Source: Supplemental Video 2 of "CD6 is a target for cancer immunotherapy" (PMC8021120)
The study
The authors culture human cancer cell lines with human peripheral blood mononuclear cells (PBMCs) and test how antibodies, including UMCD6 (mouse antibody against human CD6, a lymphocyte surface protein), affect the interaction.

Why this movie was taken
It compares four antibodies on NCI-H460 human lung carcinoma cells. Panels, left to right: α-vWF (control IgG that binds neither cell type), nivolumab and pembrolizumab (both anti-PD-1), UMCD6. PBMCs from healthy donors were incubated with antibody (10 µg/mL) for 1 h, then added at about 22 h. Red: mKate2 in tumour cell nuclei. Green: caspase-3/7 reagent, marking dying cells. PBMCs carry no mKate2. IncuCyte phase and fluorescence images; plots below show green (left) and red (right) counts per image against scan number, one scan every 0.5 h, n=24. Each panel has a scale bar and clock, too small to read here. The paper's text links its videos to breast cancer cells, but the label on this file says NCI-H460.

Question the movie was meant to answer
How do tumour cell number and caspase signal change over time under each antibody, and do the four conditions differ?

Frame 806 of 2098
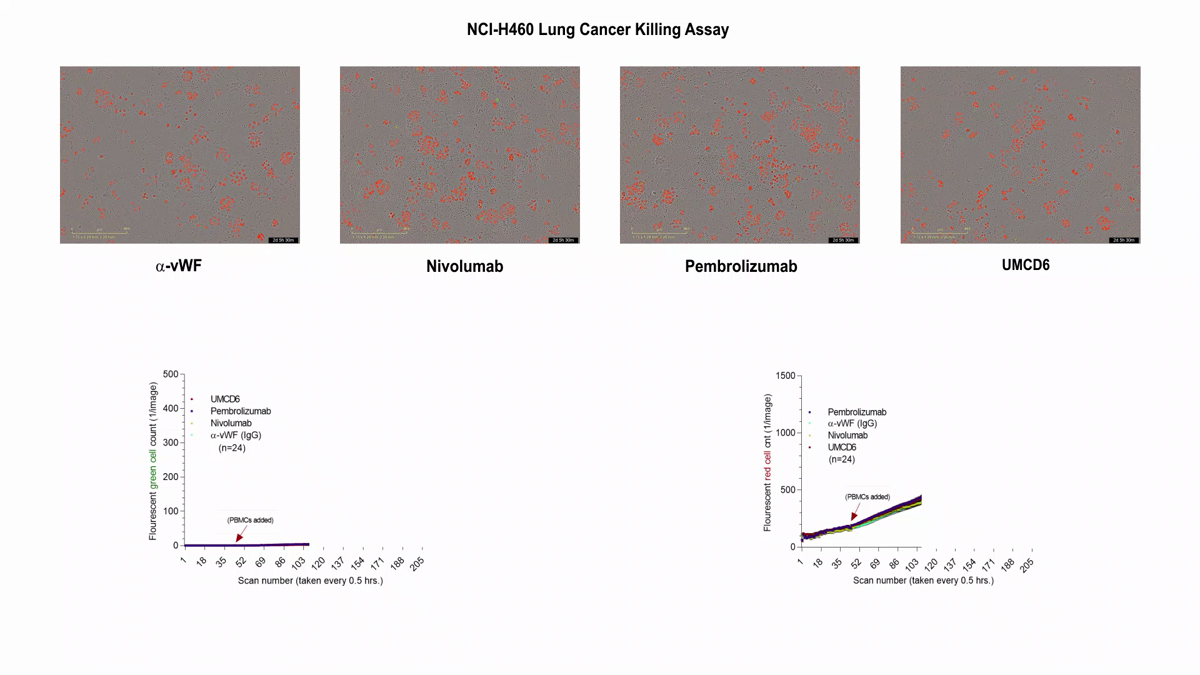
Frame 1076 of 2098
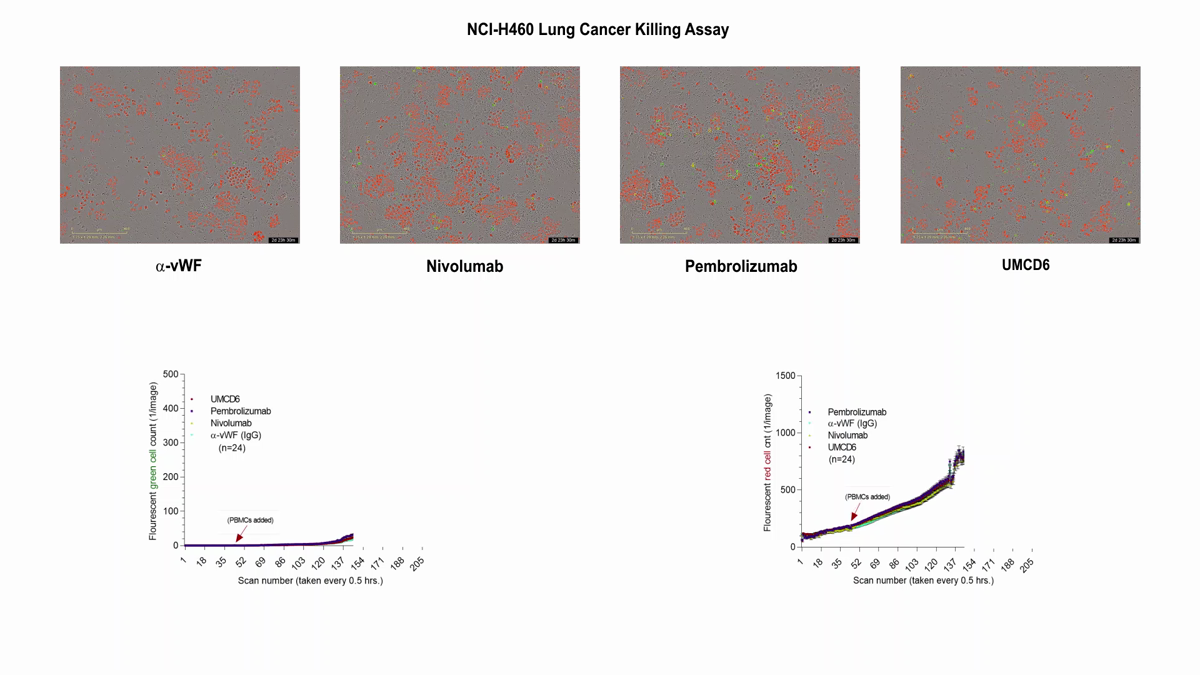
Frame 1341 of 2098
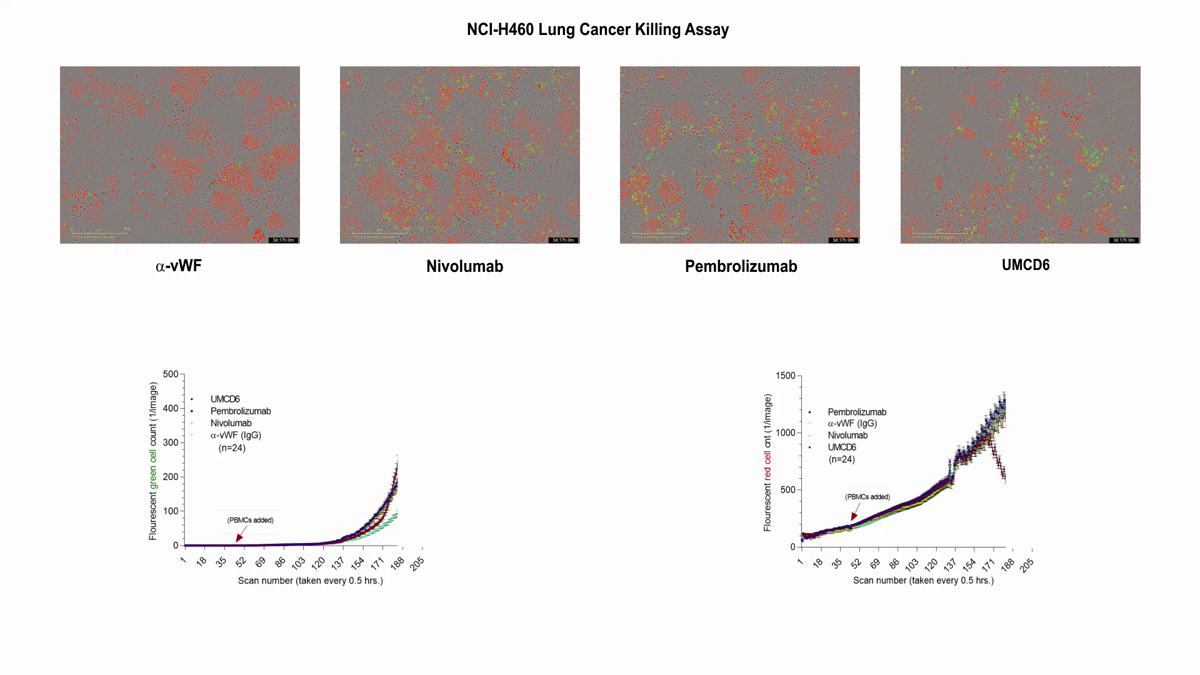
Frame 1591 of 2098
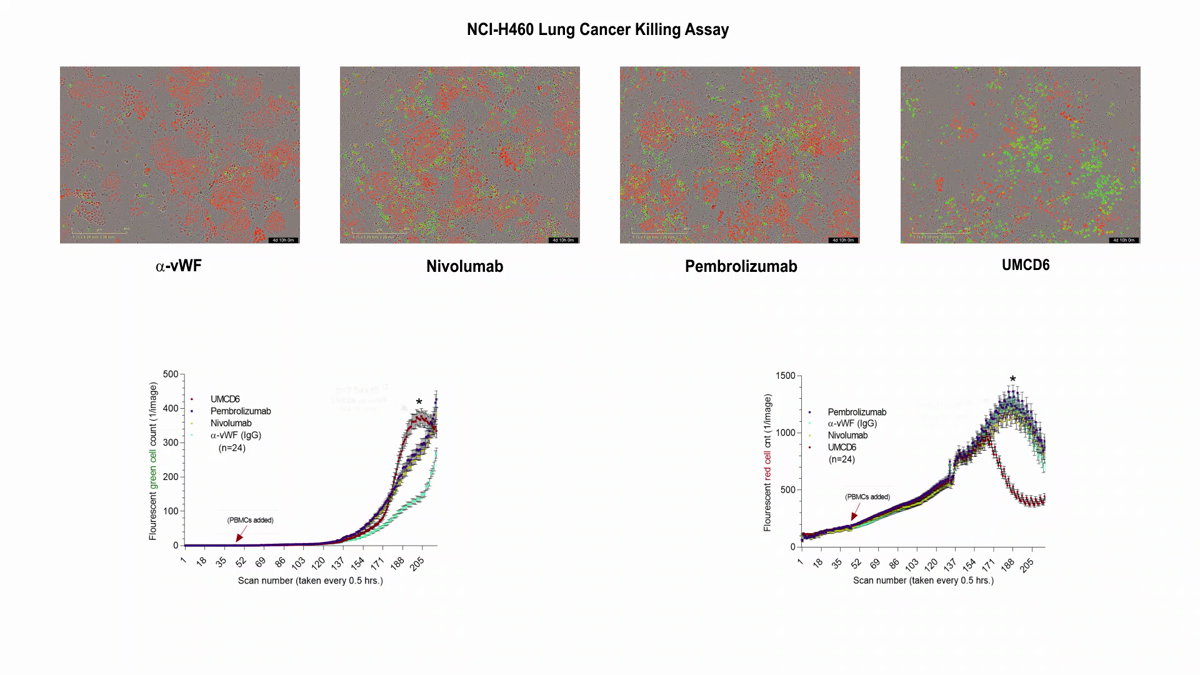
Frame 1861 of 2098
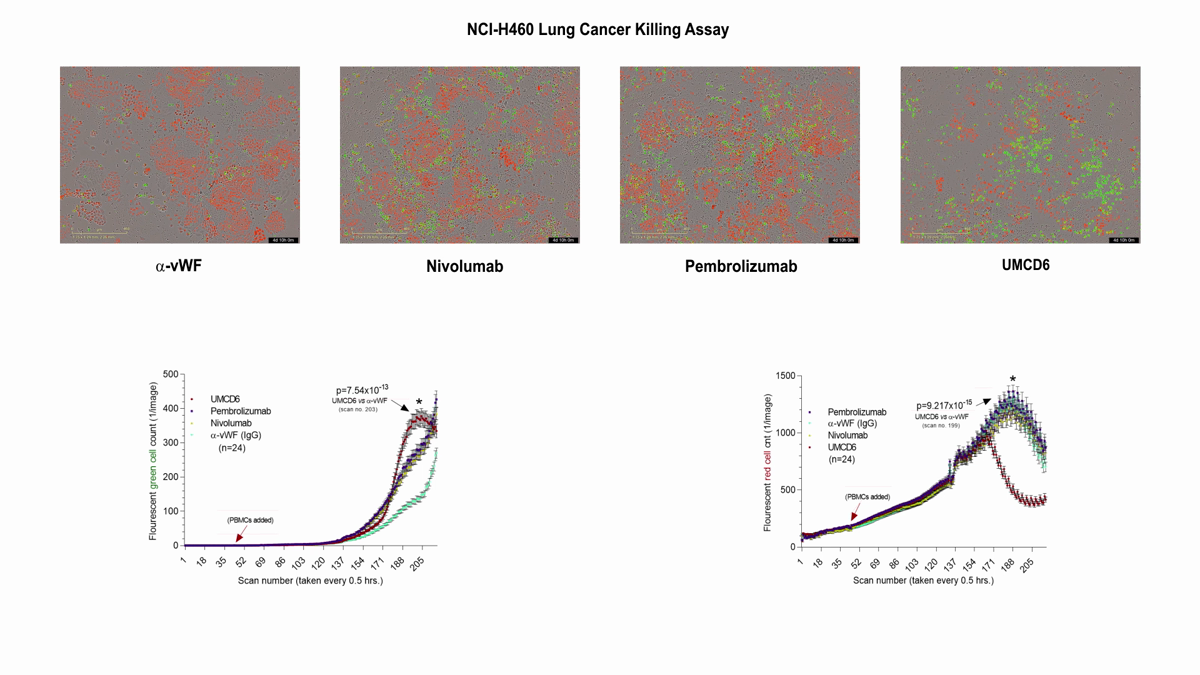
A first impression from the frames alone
Tumour nuclei disappear under UMCD6 before its caspase count becomes exceptional. mKate2 counts fall from about 83 h, while UMCD6 caspase counts remain between control and the PD-1 antibodies until about 88-89 h. About 300 nuclei are lost while caspase counts gain little more than 100. Established knowledge: perforin-rich killing can lyse cells quickly with little scored caspase activity, and dead cells can detach. Inference: part of the killing may be lytic or caspase-poor, or caspase-positive cells may be short-lived or merged into single counted objects.

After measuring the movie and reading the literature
Death signal accompanies cell loss; counting hides it
Under the anti-CD6 antibody the plotted number of lung cancer nuclei falls about three hours before the plotted count of dying cells speeds up, but in the one field shown the death signal grows in the same places and no later than nuclei vanish, and clumped dying cells are under-counted; the three-hour lag in the 24-well average stays unexplained.

When lymphocytes treated with the anti-CD6 antibody UMCD6 attack H460 lung cancer cells, the nuclei and the caspase signal seem to disagree. The plotted nuclear count turns down near 82 h, while the caspase count stays below the PD-1 arms until 88.5 h. Digitising confirms it: about 316 nuclei lost, about 92 caspase objects gained. The published Fig. 3 shows the same curves. Overtaking the PD-1 arms is a poor clock, because they had a head start; the UMCD6 caspase curve itself bends up at about 85 h, so the lag in the 24-well mean is about 3 h.

That lag is not explained here. The only UMCD6 field shown turns at about 86.5 h, later than the mean, and has no lag: red and green area break together and move at -217 and +221 px/h. Its caspase object count even speeds up first, at 81.5-83.25 h. In space, 35 of 36 tiles that lose red gain green. This meets the first reader's own refuting test in kind, in one field, but at a later hour.

The mismatch in numbers is better explained. UMCD6 makes cells clump, as the authors note, and they count objects, dropping those under 100 um2. From 86.5 to 93 h the field gains 59 green objects, but their area equals 192-235 single caspase-positive cells, against about 122 nuclei lost. In LNCaP, UMCD6 objects fall from 194 to 66 at unchanged area. But merging begins only after 86 h; over 82-86 h object size is flat, so it cannot account for the lag.

The order does not repeat in 2 other movies. In Fig. 5A,B UMCD6 caspase also overtakes late, but nuclei separate only afterwards.

Of the reader's alternatives, merging is supported for the numbers, a short-lived signal is contradicted since green area persists, and largely caspase-poor killing is not supported. A caspase-poor minority is open: 8-21% of lost red blobs had no green within 2 px, 28-35% within 1 px, and perforin does rise with UMCD6. Such killing is known elsewhere (PMC5814191).

Seen: co-located, simultaneous area exchange in one field, and under-counting. Untested: single-cell order, death mode, the other wells. Area is not cell number, and retained red also often has green nearby (57%). The number mismatch is best read as a counting artefact (0.65); the lag in the mean remains unexplained.

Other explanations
1. Caspase-poor or lytic killing as a large early component (about 0.12). FOR: 3 h lag and 316:92 ratio in the mean; merging absent before 86 h; UMCD6 raises perforin and granzyme B (Fig. 7, Fig. S7). AGAINST: 35 of 36 losing tiles gain green; zero area lag; object count speeds up before red falls in the field. Not excluded as a minority: 8-21% of lost red blobs had no green within 2 px, 28-35% within 1 px, depending on threshold; movement and dim signal could give the same.
2. Delay in dye build-up or in reaching the object threshold (about 0.1 as main cause). FOR: lag in the mean. AGAINST: none in the field.
3. Short-lived caspase signal. AGAINST: green area grows and persists through 102 h. Detachment of unstained dead cells cannot be tested.
4. Red-count segmentation artefact (about 0.1 for the early lag). FOR: all four plotted red curves jump by roughly 200 around scans 133-138 without a matching step in panel red area, so red counts can shift without cells changing. AGAINST: the UMCD6 decline is arm-specific and visible as lost red area.
5. mKate2 dimming without death. AGAINST: loss is co-located with green.

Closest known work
Nearest: PMC8021120 (source, opened in passages and figures): same curves plotted. Left as new: only the area, tile and merging measurements, a technical point.
PMC13511485 (opened in passages): same assay and size filter in SUM-159/149; caspase up, survival down; no lag analysis in the passages read.
PMC10821976 (opened in passages): UMCD6 raises perforin in tumour-infiltrating lymphocytes; organoid death by annexin V; no red/green timing in the passages read.
PMC5814191 (opened in passages): CTL killing of HPV-E7 keratinocytes, about 35% still dying under a caspase-3 inhibitor; the proposed biology, in another system with inhibitors.
PMC6092488 (opened in passages): single-cell granzyme and caspase reporters under NK attack; the kind of test needed, not this antibody.
PMC12086168 (abstract opening only): itolizumab and CD318+ lines.

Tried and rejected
My first reading, that merging explains the lag as well as the number mismatch, failed: pixels per green object are flat over 82-86 h. Digitisations in checks used a wrong scale (downsized preview) and were replaced in a check. Clock crops in checks missed the clock. Red objects stay near 300 while red area falls, so red objects were not used for nuclear loss. The pixel fate test depends on threshold and radius (68-93% of lost red pixels with green nearby; 41-83% of retained ones). Control arms lose only 3-6% of red, so they are weak negatives. Other-movie areas were sampled at 16 times and jump late in Video 1; onset was not fitted there. Single-nucleus tracking was judged not feasible at 2-3 px per nucleus.

